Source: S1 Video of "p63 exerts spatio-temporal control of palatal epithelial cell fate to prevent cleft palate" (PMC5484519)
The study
The authors change the level of p63 in mouse embryos, including Tgfb3 mutants that have cleft palate, and examine the epithelium of the palatal shelves. Each shelf is a core of mesenchyme covered by basal epithelial cells and a surface layer of flattened periderm cells. Where two shelves meet, their epithelia form a midline seam.

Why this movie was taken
It is the wild-type reference, to be compared with similar movies of Tgfb3 mutants with normal or reduced p63. Palatal shelves from E14.0 mKrt17-GFP embryos were placed in contact for 3 h, embedded in agarose, sliced midway along the front-back axis and filmed by confocal microscopy (10x objective). GFP (green), driven by keratin 17 upstream sequence, marks periderm; other tissue is unlabelled. Single panel. The legend says one Z position (label z = 99 µm); the methods mention maximum projections. The clock runs from 2:00:00 to 26:20:00, apparently h:min:s although marked "s". The top axis is in mm, numbered every 0.2 mm. Frame interval not stated; many frames are repeats.

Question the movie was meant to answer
How do GFP-labelled periderm cells behave where the two shelves meet during about 24 h of culture?

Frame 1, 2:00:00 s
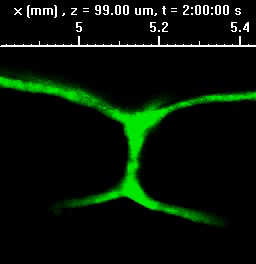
Two palatal shelves have met, and their periderm still forms a continuous layer along the line of contact. Each shelf is a mesenchymal core under basal epithelium, both unlabelled here, so the dark areas flanking the seam are tissue rather than empty space. The Krt17-GFP periderm coats the free surfaces and runs between the shelves as a bridge roughly 0.2 mm long, narrowing to about 25 µm near mid-seam.

Periderm normally keeps embryonic epithelia from sticking to one another before they should. For the palate to fuse, it must leave the interface so that the basal cells beneath can adhere; the basal seam is then removed and the mesenchyme becomes continuous. In other work, TGFβ3 signalling lowers p63 in the medial edge epithelium, and periderm has been reported to migrate toward the oral and nasal ends of the seam, with cell death and extrusion also proposed. The movie tests how wild-type periderm clears.

GFP already fills a wedge at each end of the seam, the larger at one surface. These wedges could be early accumulations of displaced periderm, but two curved, periderm-lined shelves meeting would also create them. The saturated signal hides individual cells, so one frame cannot separate these.

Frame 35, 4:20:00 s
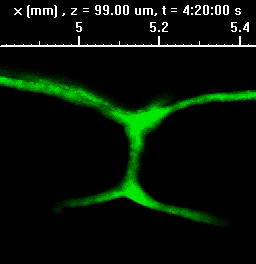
The periderm is starting to clear from the middle of the seam. Over 2 h 20 min, Krt17-GFP there fades gradually from near-saturated to a dim band, the last bright patches in mid-seam disappear, and the strongest signal draws back toward the two ends. The bridge stays continuous with about the same length and width, so the shelves have not pulled apart and some periderm, or its GFP, remains between them.

Periderm on the free surfaces beside the larger wedge stays bright, which argues against general bleaching, but the surfaces beside the smaller wedge both dim by about a fifth. Part of the decline toward that end may therefore not be specific to the seam. Because GFP usually persists for many hours, promoter shutdown alone would probably be too slow for the larger mid-seam loss; thinning or departure of labelled cells fits better, though death with GFP leakage, or movement out of the optical section, could also contribute.

The retreat toward both ends suits migration to the oral and nasal surfaces, but no cell can be followed, and neither wedge enlarges. The saturated area shrinks by roughly a tenth in the larger wedge and a third in the smaller one. Arrival of displaced cells there is therefore unproven.

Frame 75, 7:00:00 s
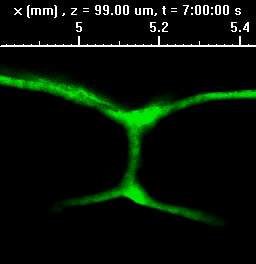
The periderm keeps thinning out of the seam, and the loss now reaches its ends. Krt17-GFP was near-saturated in the stalk below the larger wedge; over 2 h 40 min it falls to a level close to mid-seam, so the saturated edge draws back roughly 50 µm toward that surface. The smaller wedge also loses its bright extension into the seam. The change is gradual, and a continuous band of similar width remains, so the seam is not yet free of labelled periderm.

The withdrawal again fits cells leaving toward both surfaces. However, the brighter patch in the upper seam fades roughly in place rather than visibly travelling outward, and both saturated wedges shrink. Cell thinning, death or loss from the optical plane therefore remains possible, as does onward spread of cells from the wedges.

The periderm on the surface beside the smaller wedge also dims somewhat, while that beside the larger wedge stays bright. Some of the decline at the smaller end may thus not be specific to the seam.

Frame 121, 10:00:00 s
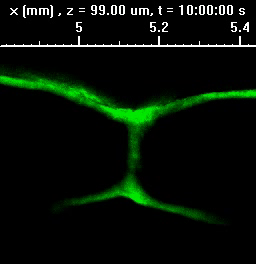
The periderm sheet between the shelves is thinning unevenly, and its weakest point lies just inside the smaller wedge. A dim neck of Krt17-GFP appears there around 8:00 to 8:20 and persists at about half the brightness of mid-seam. Signal still crosses it, so the sheet has not parted. The rest of the seam dims slowly and stays about as wide, so labelled cells or their GFP are being lost along it rather than squeezed into a thinner line. Local death, cells pulling toward the surface or exit from the optical plane could all make such a weak point.

The bright patch in the seam drifts about 15 µm away from the larger wedge toward mid-seam, roughly 5 µm/h, as it fades. Labelled cells may therefore shift along the seam, but this one does not head for the nearer surface; uneven fading within a longer patch could mimic the drift.

At the larger wedge, the saturated area extends about 25 µm farther along one shelf while its opposite edge withdraws about 20 µm and the layer on that other shelf dims. The labelled population is therefore probably shifting to one side as well as spreading, though local changes in brightness could mimic it. The smaller wedge keeps fading, with no sign of accumulation there.

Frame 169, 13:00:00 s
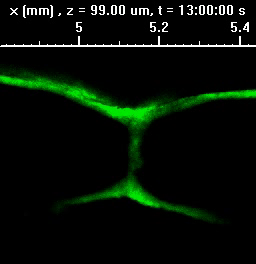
The periderm between the shelves is losing its form as an even sheet, but it has not parted. Krt17-GFP fades further along the seam, most strongly in the half next to the smaller wedge, and the narrow neck still carries faint signal. The brightest spot in the seam now lies about 30 µm nearer the larger wedge, but this is a change of patch rather than movement. Both patches are visible together from about 10:20; the deeper one fades where it is, and the one nearer the larger wedge keeps its place and fades more slowly. Loss is thus local, with some labelled cells persisting longer than their neighbours.

Between about 10:40 and 12:40, the seam's edge turns irregular just above the neck, where a dim, roughly cell-sized bulge pushes toward one shelf. It may be a labelled cell rounding up or being displaced, perhaps a dying one; the unlabelled basal cells remain invisible.

Both wedges flatten toward their surfaces. The larger loses its deep, saturated part and extends another 20 µm or so along the same shelf as before, while the layer beside it on the other shelf dims further. At the smaller wedge, the brightest area begins to stretch after about 12:00 and reaches some 25 µm farther along one shelf, which hints at outward spreading.

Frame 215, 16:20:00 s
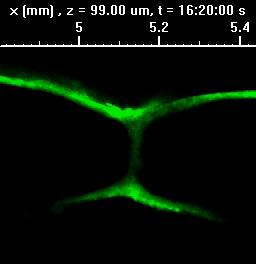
The periderm between the shelves is now reduced to a faint, even trace, while labelled cells appear to spread outward from the smaller wedge. There, the brightest Krt17-GFP advances steadily along one shelf, gaining about 50 µm over 3 h 20 min, with a ledge-like tip that runs along the outer, cavity-facing side of the dimmer layer already there. Signal on this shelf rises by about 40% in the same time. That suggests a sheet of periderm sliding over resident periderm, at a speed that suits collective epithelial migration. It is the clearest sign so far of cells leaving the junction, although surface cells could have brightened or tilted into the optical plane.

Within the seam, the last bright patch stays put and fades by about 15:40. The bulge also fades without a visible expelled body. The neck is no longer distinctly narrower than the rest, so the sheet seems to be thinning along its length rather than snapping there.

At the larger wedge, the saturated area withdraws another 15 to 20 µm from one shelf, while very bright signal reaches some 50 µm farther along the other. On that second shelf, a looser outer layer of periderm thins away between about 15:00 and 16:20, leaving a sharper layer with a ragged outer edge. Those cells may have settled onto the layer below or been shed; the frames cannot tell which.

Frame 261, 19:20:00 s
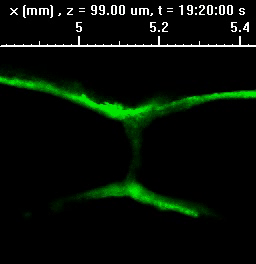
The periderm that left the junction keeps moving outward, while what remains between the shelves thins to a thread. From the smaller wedge, the bright front of Krt17-GFP advances another 45 µm or so along the same shelf. It averages about 15 µm/h, as before, but most of the gain comes by 18:00; the front then slows to roughly 10 µm/h. Its increasingly sharp tip overlaps the outer face of dimmer periderm, which favours a migrating sheet over local brightening. The junction itself stays bright, so the population is elongating rather than moving off as a block. On the opposite shelf, the labelled layer's outer part fades and its limit draws in some 25 µm toward the junction, so spreading is one-sided in this plane.

The seam remnant dims further and its lower half now narrows, whereas earlier it mostly faded at constant width. It is still continuous. At the larger wedge, the brightest cells sit at the surface above a dim triangular mouth, as expected if periderm is withdrawing from the seam, and a small bright spur appears on one shelf by about 18:20. Death or movement out of plane could still account for some of the seam loss.

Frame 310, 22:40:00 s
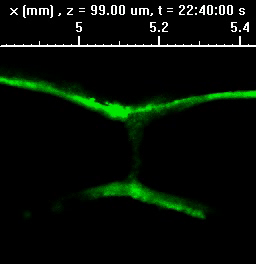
The outward spread from the smaller wedge has slowed as the last labelled trace in the seam breaks up. The front of Krt17-GFP periderm gains about 15 µm over 3 h 20 min, mostly in the first hour, so the steady 15 µm/h pace has ended. The cells may have lost the push from behind, since the junction also dims and few labelled cells remain in the seam to follow. Resident periderm alone is a weaker explanation, because the front had been advancing over it for hours; the dim layer ahead now ends only some 20 µm beyond the tip, so the front may also be nearing the place where the surface leaves the optical plane.

The seam's lower half is now faint and patchy, but not clearly severed.

At the larger wedge, periderm on both shelves now converges on the midline. On one shelf, the bright spur moves roughly 20 µm toward the junction after 20:00. On the other, from which the saturated signal at the midline withdraws about 40 µm, a bright outer layer advances some 35 µm toward the junction, about 10 µm/h, narrowing the dim stretch between them. A compact clump forms beside the midline. Surface cells are therefore probably crowding or contracting inward, so the clump need not consist only of cells from the seam.

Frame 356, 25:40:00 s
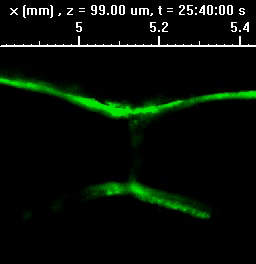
The periderm now forms a bright, even surface layer across the larger end of the seam, while the labelled remnant below has almost gone. The outer layer that has been advancing toward the midline gains about 20 µm more and joins the junctional cells by about 23:40, closing the dim stretch on that shelf. The compact clump then flattens, and strong Krt17-GFP reaches some 60 µm or more along the shelf it had left earlier, while the spur on the opposite shelf moves in and merges with the layer. The new cover is therefore probably built by periderm converging from both shelves as well as by junctional cells spreading outward, although local brightening or a tilt into the optical plane could contribute.

Within the seam, signal keeps fading in place, leaving a dim wedge below the larger junction and barely detectable traces in the lower half. Labelled periderm is thus nearly cleared, but basal cell removal and mesenchymal confluence cannot be judged here.

At the smaller wedge, the front creeps another 15 µm or so, about 5 µm/h. On the opposite shelf, the layer between a bright patch and the junction dims, but the patch does not clearly move.

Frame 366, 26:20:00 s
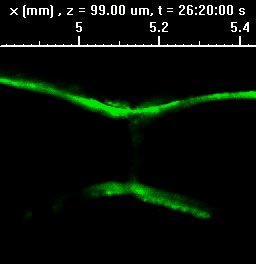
The last labelled thread of periderm in the seam now parts in the middle. The trace loses about another third of its Krt17-GFP, and from 26:00 a stretch of some 20 µm in mid-seam is essentially at background, leaving a dim stub below the larger junction and a fainter one at the smaller. The surfaces change little over these 40 min. The front beyond the smaller wedge does not measurably advance, but at its recent 5 µm/h it would have gained only about 3 µm, so this is not evidence of a stop. The continuous layer across the larger end persists, so its formation was not a brief fluctuation.

Over about 24 h, then, wild-type periderm largely clears from the interface while the two surfaces stay roughly 0.2 mm apart and the shelves remain together. The sustained one-sided advance at the smaller end supports migration out of the seam; in-place fading elsewhere leaves room for cell death, loss of GFP or movement out of plane. Clearance probably lets the unlabelled basal layers meet, but fusion itself is not shown.

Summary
Periderm covers each palatal shelf and normally prevents premature adhesion. It must leave the contact zone before the basal layers can meet. At 2:00 the Krt17-GFP periderm formed a continuous, near-saturated sheet between the shelves, with a wedge at each end. Mid-seam signal fell first (by 4:20), then signal toward the ends (by 7:00). By 16:20 only a faint trace remained; it became patchy by 22:40 and parted in mid-seam at about 26:00.

Meanwhile, labelled cells at the smaller end appeared to slide along one shelf, over the outer face of dimmer periderm, at about 15 µm/h from 13:00 to 19:20, then at about 5 µm/h. At the larger end, signal shifted onto one shelf from about 7:00, leaving the other dim near the junction. After 19:20 surface periderm on both shelves moved toward the midline; a compact clump formed by 22:40, and a bright layer spanned the junction from about 23:40. The shelves stayed together and their surfaces stayed roughly 0.2 mm apart. Migration probably contributes to clearance, but death, loss of GFP or movement out of plane could account for part of it. Basal cells and fusion were not visible.

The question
The movie answers partly. It clearly shows that wild-type periderm signal is largely lost from the interface in about 24 h while labelled periderm persists over both ends (compare 2:00, 7:00, 16:20 and 26:20). How the cells leave is less clear. The advancing front beside the smaller junction (13:00 to 19:20) is the best evidence for outward migration. From 10:00 to 19:20, signal on that shelf rose by about 80%, an amount similar to the loss from the middle of the seam and the smaller junction together, although saturation prevents a true budget. Against a simple migration account, the seam patches mostly faded in place, one drifted about 20 µm inward between 5:40 and 9:40, and the wedges' saturated areas shrank. At the larger end, late movement on the surface was toward the junction rather than away from it. No cell was followed from seam to surface, so the origin of the spreading cells is inferred.

The companion movies support a requirement for Tgfb3, with one explant each. In the Tgfb3 mutant, periderm stayed bright on both facing surfaces for about a day and the shelves drew apart, so clearance is not a general result of culture or imaging. In the Tgfb3 mutant with reduced p63, the seam largely cleared, and a labelled bar within it appeared to slide into the surface layer in the first 4 h, which is more direct evidence of exit by movement than anything here.

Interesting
1. Spreading at the smaller end is one-sided: the front advances on one shelf, while on the other the labelled layer draws in about 40 µm toward the junction after 16:00, leaving one isolated dim spot. A second spot farther out appears anew by about 15:00. Local adhesion or resident periderm may steer the cells, or the slice may be tilted. Confidence in the asymmetry is moderate, in its cause low. Test: repeat slices, full z-stacks and photoconverted seam cells.

2. Ragged, bright fragments sit just outside the larger junction from 16:20 and partly separate from the layer by 26:20. They could be extruded or dying periderm, or loosely attached living cells. Extrusion occurs at the ends of the seam in other live imaging (PMC4388528), but similar fragments also appear late on one shelf of the Tgfb3 mutant, so they may not depend on seam clearance. Confidence is low. Test: a live caspase reporter, a membrane dye and caspase inhibition.

3. At the larger junction, periderm on both shelves converges on the midline and a continuous bright layer forms (19:20 to 26:20). This could be contraction that keeps the surface covered as the seam clears. In other work, ROCK-dependent actomyosin contraction drives epithelial convergence toward the midline (PMC4388528). Confidence in the convergence is moderate, in contraction low. Test: image myosin and junction reporters, and inhibit ROCK.

